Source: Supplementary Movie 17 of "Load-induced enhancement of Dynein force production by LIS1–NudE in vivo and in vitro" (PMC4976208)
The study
The authors hold single lipid droplets with an optical trap in living COS1 cells (and, separately, after purification) to study the forces made by the microtubule motors that carry them, and test the roles of the dynein regulators LIS1, NudE/NudEL and dynactin.

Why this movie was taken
It is one of several examples from cells treated with siRNA against both NudE and NudEL. The image is label-free differential interference contrast (DIC); no fluorescent marker is shown. Lipid droplets have a bright side and a dark side. An unmoving, moderate-power trap sits at about the centre of the field; a printed label, "Trapped -->", points to the held droplet. "Plus Ends" is printed at lower centre; in these cells microtubule plus ends lie mostly towards the periphery. Scale bar 1 µm. A number is printed at the bottom, but its format is not explained, so the frame interval is uncertain. The first and last frames show different views; whether the stage moved or clips were joined is not stated.

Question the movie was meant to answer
With NudE and NudEL reduced, how does a droplet behave in the fixed trap over time, in which direction does it move, and does it leave the trap?

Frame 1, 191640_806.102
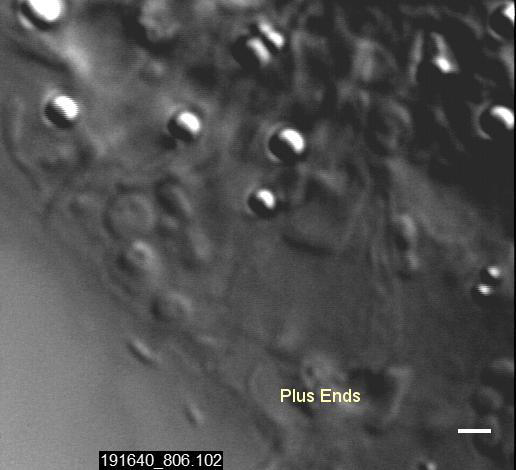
This is the thin outer region of a COS1 cell, where lipid droplets, stores of neutral lipid inside a phospholipid monolayer, serve as cargo for microtubule motors. Dynein normally pulls droplets toward microtubule minus ends, generally in the cell interior, while kinesins pull toward the plus ends, mostly near the periphery. The cell margin crosses the lower left, and the crowded, thicker cytoplasm lies to the upper right, so inward dynein-driven travel would probably run roughly that way. The droplets' high refractive index gives them strong contrast and lets an optical trap grip them without a label.

In other work, NudE or NudEL helps bring LIS1 to dynein, and LIS1 prolongs dynein's hold on the microtubule under load. With both NudE and NudEL targeted by siRNA, the trap asks whether the droplet's motors can still sustain a pull, and in which direction. The siRNA reduction itself cannot be seen here.

For now, several round droplets, many about 1 µm across, lie dispersed through the cytoplasm, with some touching in pairs. One slightly smaller droplet sits near the trap's expected position, but no "Trapped" label appears, so capture is not established. A single frame cannot show which droplets are being actively carried.

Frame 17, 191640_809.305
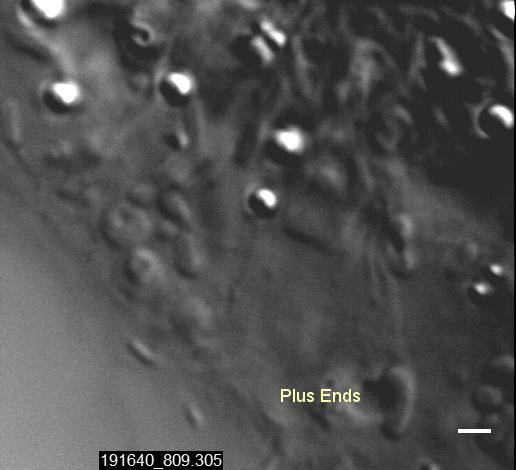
One untrapped droplet makes a directed run, so at least some motor transport probably persists in this cell. It first shifts about 0.25 µm toward the plus-end side, then reverses at about 807.5 and travels about 1.4 µm away from the "Plus Ends" side, exposing a small granule it had been overlapping. If the clock counts seconds, it covers this in about 1.8 s, averaging 0.8 µm/s and slowing at the end, a plausible speed for a microtubule motor under little load.

The direction favours dynein, although the polarity of the track underneath is not visible. Incomplete knockdown, or dynein needing less NudE/NudEL help at low load, could explain the run. A neighbour nearer the margin moves about 0.4 µm the same way, so local cytoplasmic flow may contribute. Stage drift does not, because the objects outside the cell stay put.

The droplet near the trap's expected position barely moves, which fits either being held or lacking active motors. The larger droplet beside it blurs, probably changing depth.

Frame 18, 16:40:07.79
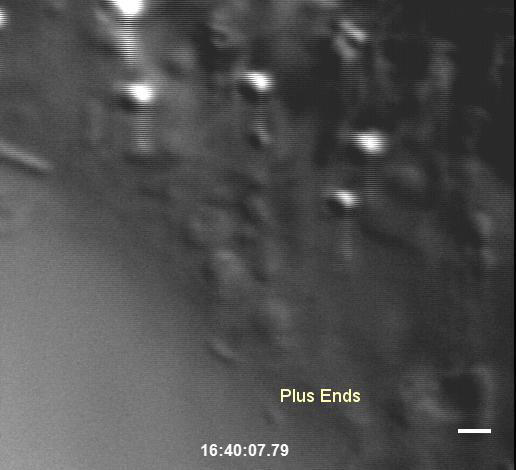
The droplets show no clear new transport over this step. All of them, the vesicle-like bodies near the margin and the small rod at the cell edge shift together by about 2.4 µm while keeping their spacing to within roughly 0.2 µm, so this is the same region of the same cell seen through a moving field. Motors pulling separate cargoes would not preserve that pattern. Every bright droplet also trails a streak in one common direction, as expected if the stage was still moving during the exposure; the streaks are not microtubules.

The droplet that ran earlier still sits clear of the small granule, so it has neither returned toward the plus ends nor gone appreciably farther inward. Its motors may have detached, paused or reached a balance of opposing pulls. The clock format has changed, so the time elapsed cannot be read directly from it.

The smaller droplet I suggested might be held shifts with its neighbours, so if the trap is fixed and on, it was not captured. No trapped label appears yet.

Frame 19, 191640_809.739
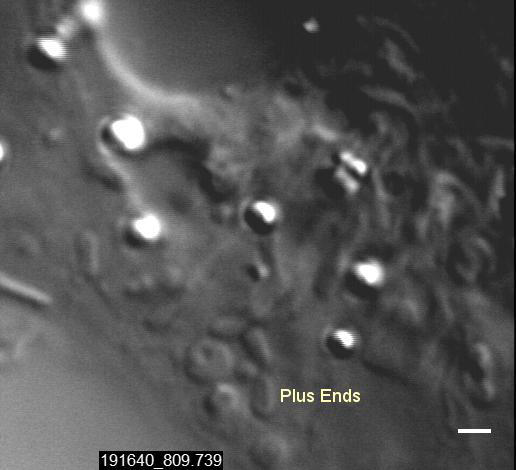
The droplet that ran inward has nearly stopped, its motors giving little further travel. It remains about 1.7–1.8 µm from the small granule, almost the same separation as before, so it has neither returned toward the plus ends nor made another inward run. Other droplets, the marginal vesicles and the rod at the cell edge share a field shift of about 4 µm, so that displacement is not motor transport. One peripheral droplet gains perhaps 0.2–0.3 µm on its neighbour toward the plus-end side, too little to separate from local jiggling or the change of image.

The slowed droplet now lies close to the trap's expected position, making it the likeliest candidate for capture. Yet it carries no trapped label, and its slowing began before it was there, so detached motors or balanced dynein and kinesin remain possible.

The original clock format returns only 0.43 units after its last reading. The prefix 1640 matches the other stamp's 16:40, and the gap leaves room for about one intervening frame, so this is probably one continuous recording in which the stage carried the droplet toward the trap. If the units are seconds, the pause so far is well under a second, too short to call a lasting stall.

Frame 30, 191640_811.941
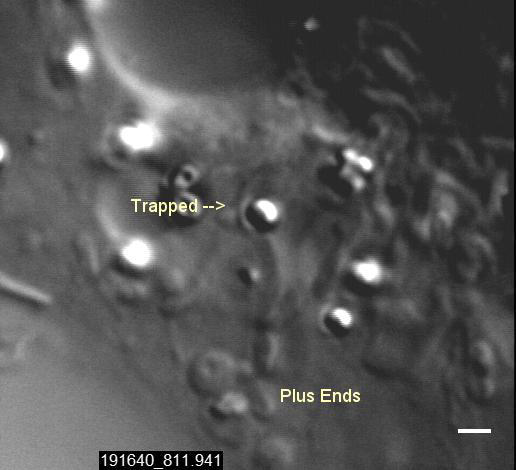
The labelled droplet is now the held cargo, confirming the earlier candidate. Its motors make no visible escape: over 2.2 clock units it stays within about 0.1 µm of its starting point. Pulls moving it only tens of nanometres against the trap could go unseen, and detached or evenly opposed motors would look the same, so weak dynein cannot be inferred from this stillness alone.

Transport continues around it. The droplet nearest the plus-end side travels about 0.6 µm inward, fastest early on, which favours persisting dynein activity. A droplet to the other side shifts about 0.8 µm the opposite way, in two steps, possibly by kinesin. These opposing movements, while the rod outside the cell stays put, argue against stage drift or uniform flow.

The strand beside that outgoing droplet bows outward, and two ring-like bodies appear nearby. Probably a soft compartment is deforming there, so membrane movement may also push that droplet.

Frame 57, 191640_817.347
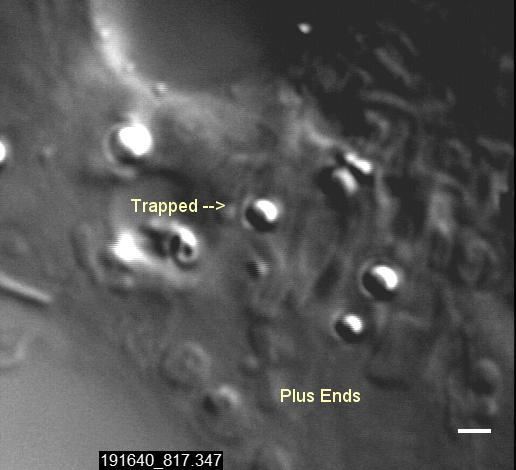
The trapped droplet still makes no visible excursion, staying within about 0.1 µm for another 5.4 clock units, so its motors give no sign of a pull strong or lasting enough to escape. That would suit dynein losing grip under load without NudE/NudEL, but detached or opposed motors remain equally possible.

The cell around it is still moving. The pair of ring-like bodies travels over 1 µm toward the plus-end side in the first half of the interval, at roughly 0.4–0.6 µm/s if the clock is in seconds, then stops beside the earlier outgoing droplet. Such start-and-stop motion favours kinesin transport, although the nearby compartment, whose edge has softened, could have pushed them.

The two droplets beyond the trap shift about 0.5 µm together, largely sideways, with little change in spacing, so they probably ride moving cytoplasm rather than separate motors. The lower one's earlier inward run has not continued. A droplet deeper inside blurs out, probably leaving the focal plane.

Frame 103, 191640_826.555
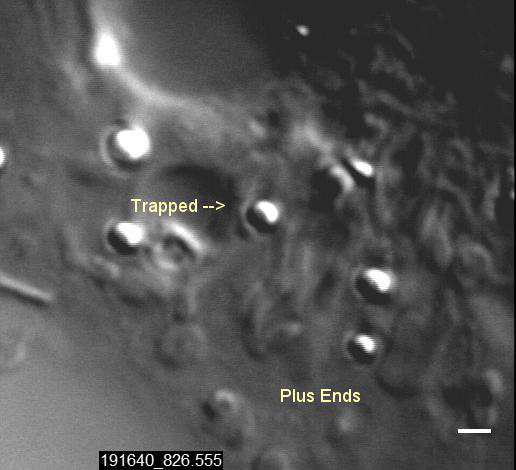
The trapped droplet's motors still produce no visible excursion: for another 9.2 clock units it stays within about 0.1 µm of its position. This longer hold makes a brief pause less likely, but cannot separate dynein that lets go under load from motors that are disengaged or evenly opposed.

The untrapped droplet nearest the plus-end side now runs outward on its own. It mostly jiggles until about 823.5, then moves roughly 0.7 µm toward the plus ends, covering about 0.5 µm in the first 1.4 units before slowing. Its neighbour shifts only about 0.2 µm, so shared cytoplasmic flow explains little of this. Kinesin is the likely driver, and because this droplet moved inward earlier, its cargo motors probably switch direction.

Beyond the trap label, the paired rings blur into one soft, ridged outline as the adjacent droplet sharpens. That probably reflects the compartment deforming and its contents changing depth; fusion cannot be established. The small granule below the trapped droplet also disappears, perhaps leaving focus.

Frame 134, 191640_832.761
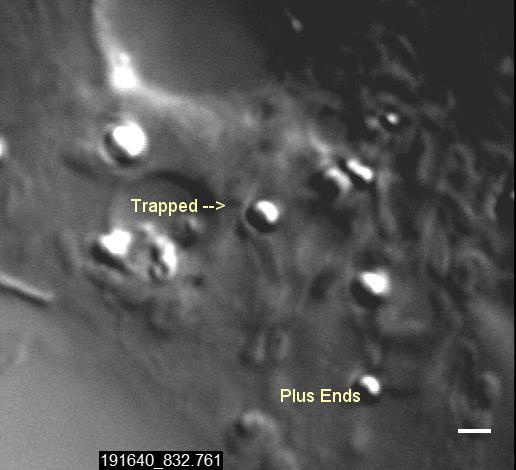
The untrapped droplet nearest the plus-end side completes a longer outward run, strengthening the case for kinesin. It travels about 1.2 µm in the first 3.2 clock units, fastest near the end of the run at roughly 0.6 µm/s if the units are seconds. It then stalls, wavering only about 0.2 µm, perhaps because its motors detach or meet opposing pulls. Its neighbour barely moves, so broad flow cannot explain the run.

The trapped droplet again shows no visible excursion, so its motors produce no escape in either direction. Free transport nearby shows that the cell remains active, but does not prove that the held droplet's own motors are engaged.

A small granule becomes visible beside the inner pair of droplets and is then found about 0.8 µm farther inward, possibly carried by dynein, although a focus change could mimic this. The compartment on the margin side turns beaded and shifts about 0.5 µm with its attached droplet, so the two probably move as a connected or crowded group rather than as separate cargoes.

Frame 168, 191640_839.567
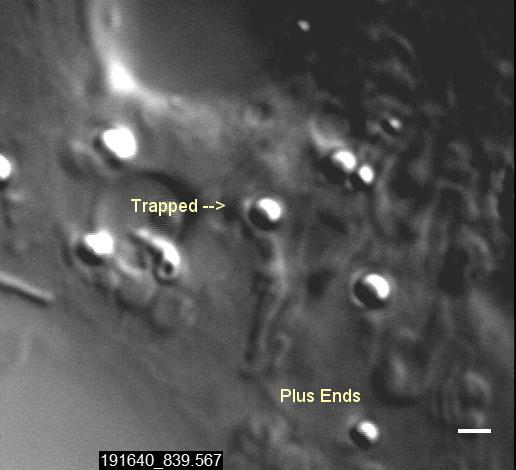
The trapped droplet now makes a small pull against the trap. Until 838.6 it holds still to within about 0.02 µm; then it moves away from the plus-end side, toward the thicker cytoplasm, and is about 0.1 µm off centre by 839.6. The rod outside the cell makes no matching move, so this is not stage drift. The direction and the start from rest favour dynein engaging and hauling against a load that grows with distance, so this cargo's motors are probably not all disengaged.

A slender strand about 3 µm long sharpens beneath the droplet just before the pull, perhaps a mitochondrion entering focus. It could have nudged the droplet, although contact is not established.

The untrapped droplet nearest the plus-end side resumes its outward travel, so kinesin probably re-engages after a pause. It wavers by about 0.2 µm until roughly 837.6, then runs about 1.2 µm, reaching 0.8 µm/s or more if the clock counts seconds. Its neighbour moves only about 0.1 µm.

The droplet beside the beaded compartment draws about 0.5 µm away while that compartment stays nearly put, opening a gap. This weakens my earlier view that they are firmly connected. A small body jumps back and forth within a large, smooth compartment, without net direction; it probably diffuses in a fluid-filled vacuole.

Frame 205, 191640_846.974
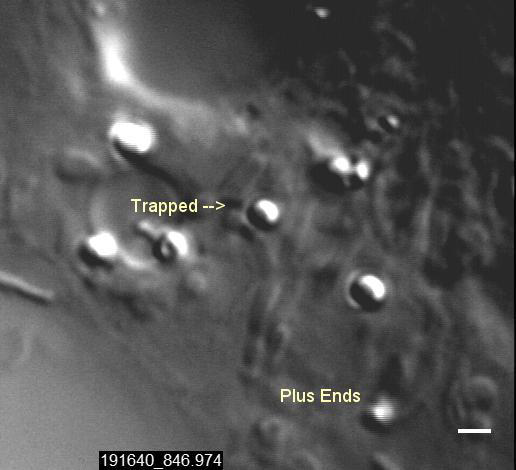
The trapped droplet's pull fails. It reaches about 0.13 µm from its resting position, away from the plus ends, holds near there until 841.0, then falls back to the trap centre within about 0.4 clock units. The pull lasts about 2.4 units in all. A slow climb, a hold and an abrupt return suit dynein working under load and then losing the microtubule; in other COS1 work, droplets that fail to escape likewise fall back quickly to the trap centre [PMC6335402]. The strand beneath it looks branched around 842 and only later fades, so it persists after the droplet has snapped back, which argues against a simple push from it. It is probably a mitochondrion bending out of focus.

The untrapped droplet nearest the plus-end side runs outward about 0.25 µm more until 840.0, then reverses and gives back about 0.8 µm by 843.4, before it blurs and wavers. The neighbour between it and the trap moves only about 0.15 µm, so this is local. Dynein may have taken over from kinesin, but elastic recoil or drift after kinesin let go is equally possible.

The droplet at the large vacuole's inner edge shifts about 0.4–0.5 µm in the last 1.2 units as that edge straightens, suggesting the soft vacuole and droplet push on each other. The beaded compartment compacts into a ring beside a bright body, while the jiggling vacuole body is no longer visible.

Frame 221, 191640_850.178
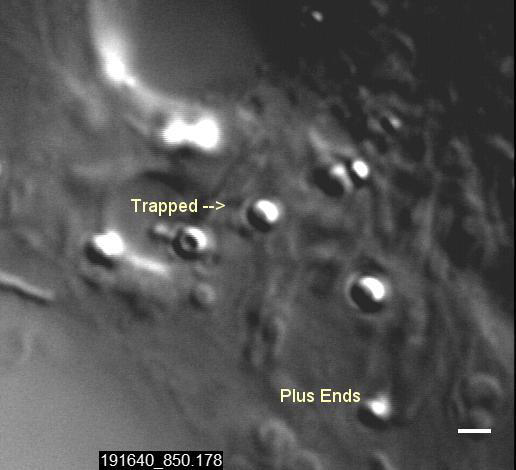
The droplet at the large vacuole's edge now makes a fast inward move, away from the cell margin, and resolves into two bodies, so my earlier single droplet was probably an overlapping pair. The larger body leads, covering about 1.7 µm in the first 1.0 clock unit, then nearly stops. The smaller one lags, then follows and narrows the gap.

A peak near 2 µm/s, if the clock is in seconds, would be brisk for motors, though not impossible. Because the slanting vacuole border flattens as the bodies leave, tension in that border was probably released, pushing or snapping them inward. Dynein could have started the move, but track polarity here is unknown. The trailing body may be linked to the leader or carried in its wake.

The ring with its attached bead drifts about 0.6 µm inward too, more slowly. The trapped droplet still stays within about 0.1 µm, and the droplet nearest the plus ends only jiggles, so the disturbance is local and reveals no pull by the held droplet's motors.

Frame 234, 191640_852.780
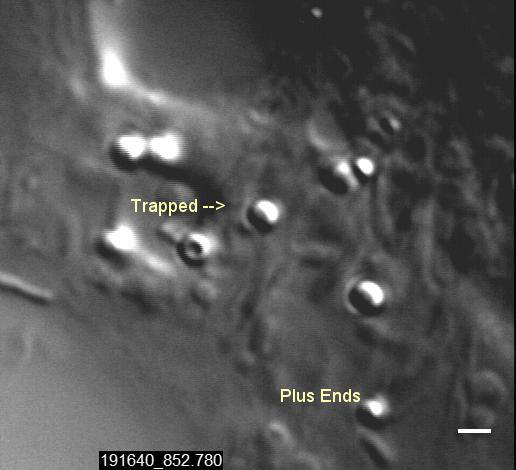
The pair of bodies at the large vacuole's edge reverses and goes back toward the cell margin. The smaller one, which trailed inward, now leads, travelling about 1.3 µm in the first 1.8 clock units (roughly 0.7 µm/s if these are seconds) before nearly stopping. The larger follows more steadily for about 1.3 µm, so their gap widens and then closes again. Such uneven, linked travel suggests a stretchy membrane or crowded connection, with kinesin perhaps pulling the leader. The vacuole's slanting border darkens again beneath them, so elastic return of the border is equally possible. Either way, my earlier idea of a simple release of tension is weakened, because the inward move was largely undone.

The droplet at the vacuole's margin side shifts about 0.4 µm inward, opposite to the pair, while the rod outside stays put, which fits local deformation rather than stage drift. The trapped droplet remains within about 0.1 µm, with no visible escape in either direction.

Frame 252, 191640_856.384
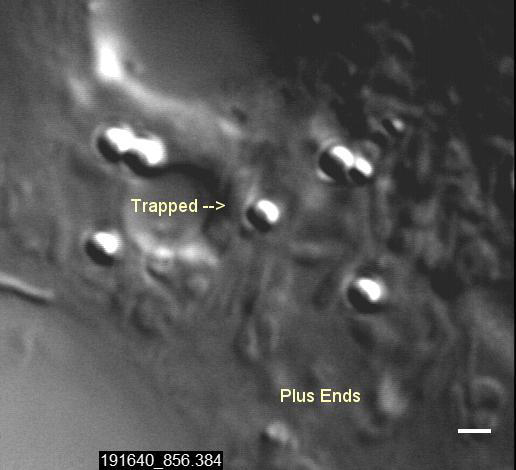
The pair at the large vacuole's edge finishes its return and settles. The trailing body moves about 0.6-0.7 µm and the leader about 0.5 µm, so they close up, mostly by 854.6, and then stay nearly still. Catching up and then stopping together suits an elastic link or a shared crowded border relaxing to rest, although kinesin detaching or stalling could end the move the same way.

The ring slides about 1 µm back toward the margin over the first 1.8 clock units while fading out of focus. Later, after about 855.2, the droplet on the vacuole's margin side shifts about 0.5 µm outward, leaving a rounded border behind. This undoes its earlier inward shift, and its delay suggests it is pushed or pulled separately rather than carried by one flow.

The plus-end droplet blurs into a pale smear, probably changing depth, so its travel cannot be judged. The trapped droplet still stays within about 0.1 µm, showing no escape in either direction.

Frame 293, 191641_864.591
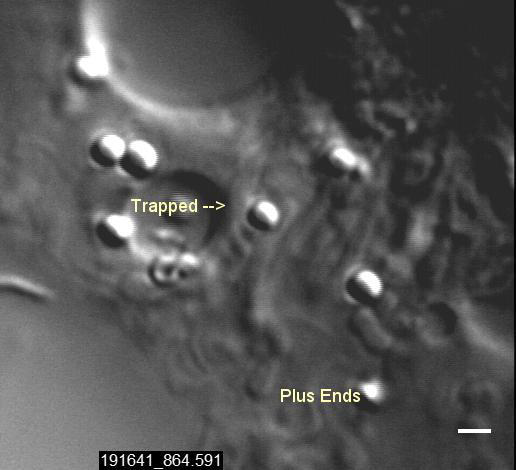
The trapped droplet makes a second failed inward pull. At about 859.7 it moves roughly 0.07 µm away from the plus-end side, holds there, and drops back within about 0.4 s by 861.6. The direction and quick return match its earlier pull, so dynein probably engaged again and let go, but this attempt is smaller and shorter, about 1.6 s against 2.4 s. In COS1 cells without knockdown, minus-end forces and hold times tend to grow from one attempt to the next [PMC6335402]; two pulls here show no such growth, too few to prove a defect.

The clock prefix advances from 1640 to 1641 where the 16:40:07.79 reading predicts, so the units are almost certainly seconds and the labelled hold is now nearly 55 s.

The droplet on the vacuole's margin side moves inward by about 0.6 µm by 858.8, falls back by 860.0, then moves inward again and slides along the vacuole border while blurring. This curved, reversible path suggests steering by the soft vacuole, though dynein may have begun it.

The droplet nearest the plus ends moves about 0.7 µm, mostly sideways, as it sharpens, with no outward progress. The vacuole's round border and beaded bodies sharpen abruptly at about 864.4, indicating a focus change rather than new organelles; the earlier ring probably left focus without disassembling.

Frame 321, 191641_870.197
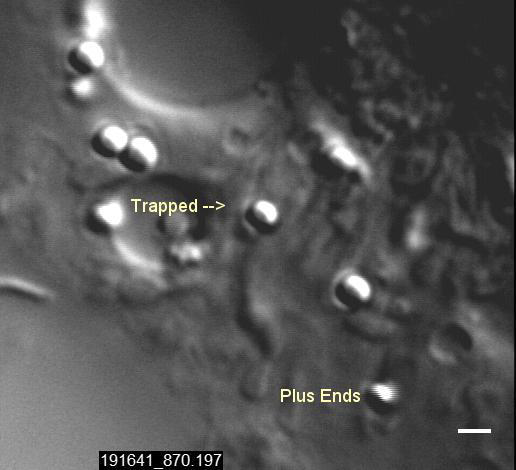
The vacuole between the cell margin and the trapped droplet changes shape, apparently carrying the droplet on its border with it. That droplet first slides about 0.5 µm along the border between 867.4 and 868.4. In the last second it moves about 0.6 µm back toward the margin side, as the vacuole's round outline broadens into an oval. This reversal fits a soft membrane pushing or pulling its neighbour better than a sustained motor run, although a focus change may exaggerate the new outline.

A round body inside the vacuole becomes visible at different positions, so the earlier jiggling body had probably only left focus and is still diffusing in fluid.

The trapped droplet shows no further pull like its two earlier ones: it remains within about 0.1 µm, now about 60 s after its label appeared, with no escape in either direction. The droplet nearest the plus ends wavers by about 0.3 µm without a run, while its neighbour creeps about 0.3 µm sideways, too slowly and slightly to assign to a motor.

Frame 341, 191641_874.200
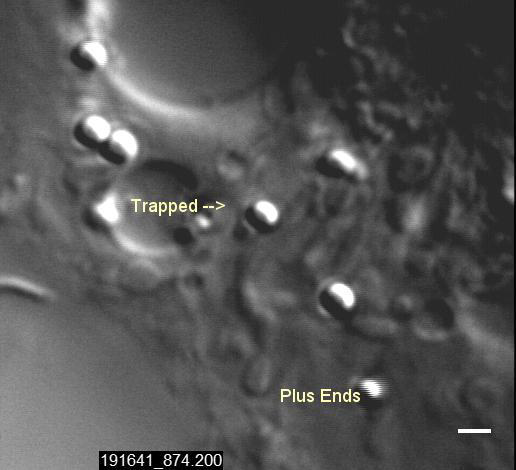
The vacuole beside the trap rounds up again, as a soft, fluid-filled compartment would if membrane tension drew it back after deformation. Its oval outline becomes nearly circular, while the beaded body on its trap-facing side shifts about 0.9 µm inward, mostly by 872.8, then slows. Decelerating together suits relaxation better than a motor run, although changing focus may contribute.

The touching droplet pair above it moves about 0.6 µm sideways without separating: roughly 0.3 µm early, a pause, then 0.4 µm in the last 0.6 s. A link or shared crowding probably holds them together. The droplet between the trap and plus ends also jumps about 0.4 µm sideways late, whereas other droplets and the outside rod barely move, arguing against stage drift. Its driver is unclear.

The trapped droplet remains within about 0.1 µm, some 64 s after its label appeared. Even with a neighbouring compartment reshaping, its motors show no new pull and no escape in either direction.

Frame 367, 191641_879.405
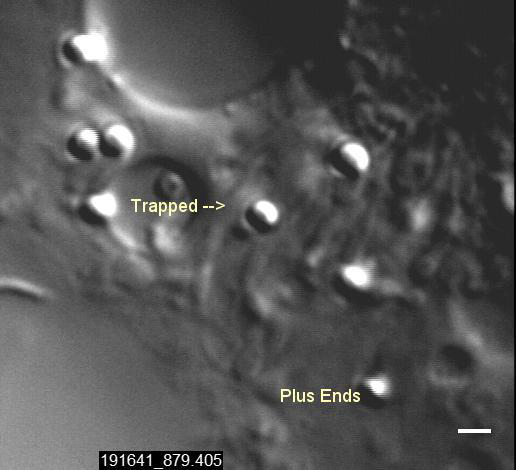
Free cargoes travel both ways close to the trap, so motor transport probably persists in both directions in this cell. The droplet between the trap and the plus ends runs about 0.8 µm inward, at roughly 0.25 µm/s, until 877.6, then slips back about 0.2 µm. Dynein hauling under low load and then loosening its grip would explain this. Meanwhile a round compartment on the peripheral side, shaded oppositely to the droplets and so probably fluid-filled, travels about 1.3 µm outward from about 876, which favours kinesin. The still outside rod rules out drift, although local cytoplasmic flow could contribute.

The touching droplet pair swivels back and forth and ends side by side with a narrow gap, so the two have not fused. Inside the vacuole, a small ring-like body appears near its inner border, fitting the diffusing content seen earlier.

The trapped droplet stays within about 0.1 µm, 69 s after labelling, with no escape in either direction. It makes no new inward pull here, so whether its motors are engaged at this moment is unknown.

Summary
Microtubule motors move lipid droplets through the crowded COS1 cytoplasm. Dynein generally hauls them inward, while kinesins haul them outward. In other work, NudE/NudEL helps LIS1 join dynein and prolong its grip under load.

Early on (about 807.5–809.3 s), a free droplet ran about 1.4 µm inward, slowing at the end. The stage probably moved it into the trap at about 809.5 s, and it is labelled from 809.9 s. It then never left the trap before the movie ends at 879.4 s, but it twice pulled away from the plus-end side and fell back: about 0.13 µm at 838.6–841.4 s and about 0.07 µm at 859.7–861.6 s. Both returns took about 0.4 s.

Nearby, a free droplet ran outward by about 1.2 µm twice (826–840 s), then gave back about 0.8 µm by 843.4 s. Another moved about 0.8 µm inward around 877 s. Motors in both directions therefore probably remained active. A soft compartment beside the trap repeatedly changed shape, and droplets on its border moved back and forth, including a fast inward excursion at 847–850 s that was largely undone by 856 s. Some droplet movements may therefore be elastic rather than motor-driven.

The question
The droplet never leaves the trap during about 69 s. It spends most of that time within about 0.05 µm of its resting place, and its only clear excursions are the two brief inward pulls; no comparable excursion toward the plus ends is visible. A slow climb, a hold and an abrupt return suit dynein that engages under load and then lets go, as failed escape attempts do in other COS1 work [PMC6335402]. The second pull was smaller and shorter than the first, whereas force and hold time tend to grow over successive attempts without knockdown [PMC6335402]. In one of the study's untreated-cell movies, a droplet is pulled out of the trap toward the cell centre within about 15 s. Two pulls in one cell cannot prove that losing NudE/NudEL is the cause, a nudge from neighbouring organelles is not excluded, and pulls of a few tens of nanometres or very brief ones could be missed. There is no knockdown readout or force trace here.

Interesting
First, the held droplet's failed pulls are separated by about 20 s of near stillness. Dynein may engage rarely, or kinesin may oppose it; I am fairly confident of the movements, less so of the motor. A fast position trace with a calibrated trap, with acute dynein or kinesin inhibition, would test this.

Second, a free droplet pauses, runs outward and then reverses. It could carry both motor types and switch between them; I am moderately sure of kinesin on the outward runs, less so of dynein on the return, which could be recoil. Imaging labelled microtubules with their growing ends would test this.

Third, the soft compartment and its bordering droplets move together and spring back. Membrane contact or crowding may couple them mechanically; I am moderately sure of coupling, unsure of its cause. Membrane labels, contact-site markers and trap-driven displacement of a bordering droplet would help. Its jiggling inner body suggests an endosomal or lysosomal vacuole, testable with LAMP1 and a fluid-phase dye.

Fourth, the rod at the cell edge is nearly straight at 811.9 s but arched by 879.4 s, while staying in place. It may be a flexible retraction fibre or filopodium, or a bacterium; confidence is low. Actin, membrane and DNA stains would distinguish these.

